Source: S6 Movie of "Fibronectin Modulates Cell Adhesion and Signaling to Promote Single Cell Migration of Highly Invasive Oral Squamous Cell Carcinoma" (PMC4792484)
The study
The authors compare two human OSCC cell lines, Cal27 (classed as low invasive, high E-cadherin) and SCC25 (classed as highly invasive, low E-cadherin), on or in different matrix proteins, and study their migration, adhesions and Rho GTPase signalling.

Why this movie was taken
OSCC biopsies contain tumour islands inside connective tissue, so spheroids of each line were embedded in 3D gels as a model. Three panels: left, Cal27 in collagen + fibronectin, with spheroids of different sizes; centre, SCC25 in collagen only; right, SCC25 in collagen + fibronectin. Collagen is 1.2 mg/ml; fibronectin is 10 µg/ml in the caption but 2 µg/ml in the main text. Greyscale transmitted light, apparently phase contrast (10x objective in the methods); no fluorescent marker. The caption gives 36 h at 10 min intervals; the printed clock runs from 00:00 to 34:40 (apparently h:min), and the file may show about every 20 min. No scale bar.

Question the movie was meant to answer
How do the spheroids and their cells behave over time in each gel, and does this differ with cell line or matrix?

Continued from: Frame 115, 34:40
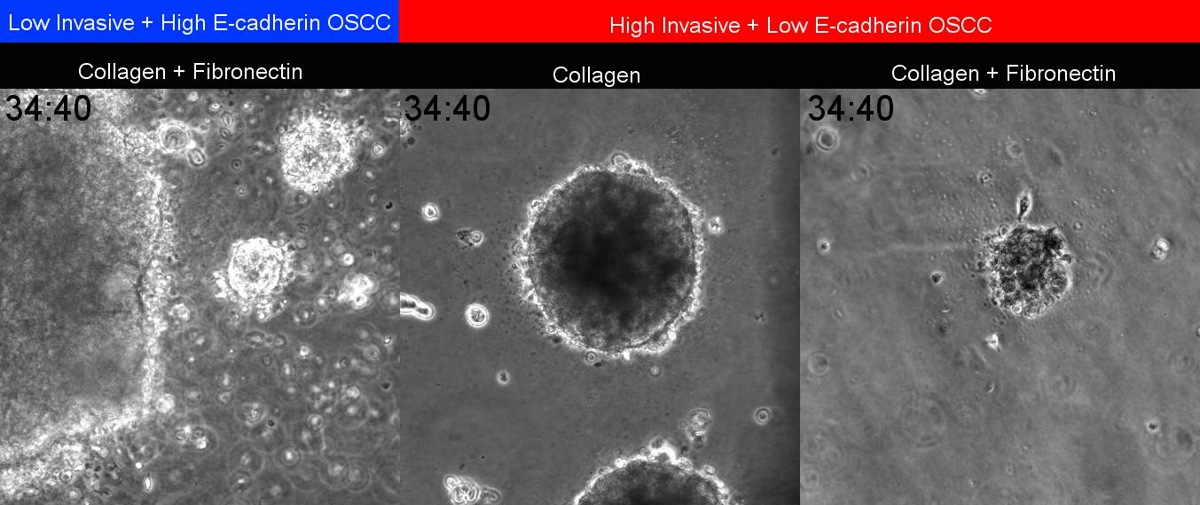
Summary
Each spheroid's behaviour depends on a contest between cell-cell adhesion and actomyosin tension, which hold the cells together, and integrin grip plus actin protrusion, which pull rim cells into the gel. None of these molecules is labelled, so mechanism is inferred from shape.

At 00:00 no aggregate was invading. The Cal27 aggregates kept compact masses, but not wholly cohesive edges: from about 12:40 the central cluster sorted into a smooth core and a rim of loose, rounded cells, and a seam opened along the large aggregate's margin. No Cal27 cell was clearly seen to elongate and crawl away.

The SCC25 spheroid in collagen re-rounded by 12:40, did not steadily enlarge and sent out no strand, but between 24:20 and about 30:00 it extruded one round, granular cell. An isolated round cell in that gel wandered nearly three diameters between 07:40 and 19:00, farther than either released cell in the fibronectin gel.

The small SCC25 cluster with fibronectin compacted, then released a cell behind a tapered protrusion at 05:40 to 07:00. Its rim loosened by 17:40, and its footprint grew by about half by 27:20. A second cell polarised at 27:40, separated at 28:00, advanced about one cell width by 29:00, rounded, and re-elongated without further progress. Detachment and sustained migration were therefore separate steps.

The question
The movie answers this partly. SCC25 with fibronectin released two polarised single cells (05:40 to 07:00, 27:40 to 28:00) and spread. SCC25 in collagen kept its size and shed one rounded cell without a leading process, while Cal27 with fibronectin loosened rounded edge cells around compact cores. The difference is thus in how cells leave, more than whether they do. This fits weaker cell-cell adhesion in SCC25 and a permissive effect of fibronectin on spreading and polarity. However, the released cells moved only a short way, no collective strands formed, and thin tethers out of focus cannot be excluded. Fibronectin's effect is confounded by spheroid size, since the fibronectin cluster is far smaller, and each condition is represented by very few spheroids. Cal27 in collagen alone is missing, and the movie cannot show that E-cadherin causes the difference; colon cancer cells can leave spheroids in collagen while keeping E-cadherin [PMC4673294].

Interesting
1. The second released SCC25 cell turns obliquely, rounds at 29:40 to 30:00, points briefly sideways at 30:20, then repolarises near its first outward axis. Collagen fibres may store direction while the cell loses it; aligned fibres do bias invasion from other cancer spheroids [PMC8887745]. The reorientation is fairly certain, the guidance speculative. Test: image fibres by reflection or second-harmonic microscopy, then compare aligned with random gels.

2. The central Cal27 cluster divides into a smooth core and loose rounded cells, with a dark gap between them from about 12:40. High-adhesion cells may be compacting away from weakly attached or dying ones. I am confident of the gap, unsure of the cause. Test: E-cadherin and viability imaging of core and rim, with an E-cadherin-blocking antibody.

3. Fine granules become more numerous close to both SCC25 spheroids; in the fibronectin gel, counts near the cluster rise by more than half by 22:20 but hardly change far away. In collagen some also lie along the path of the wandering round cell. They could be vesicles, shed blebs or remnants of dying cells, though focus may contribute. I am fairly sure of the increase, unsure of the source. Test: combine membrane dye, annexin V and a caspase reporter with cell-free gel controls.

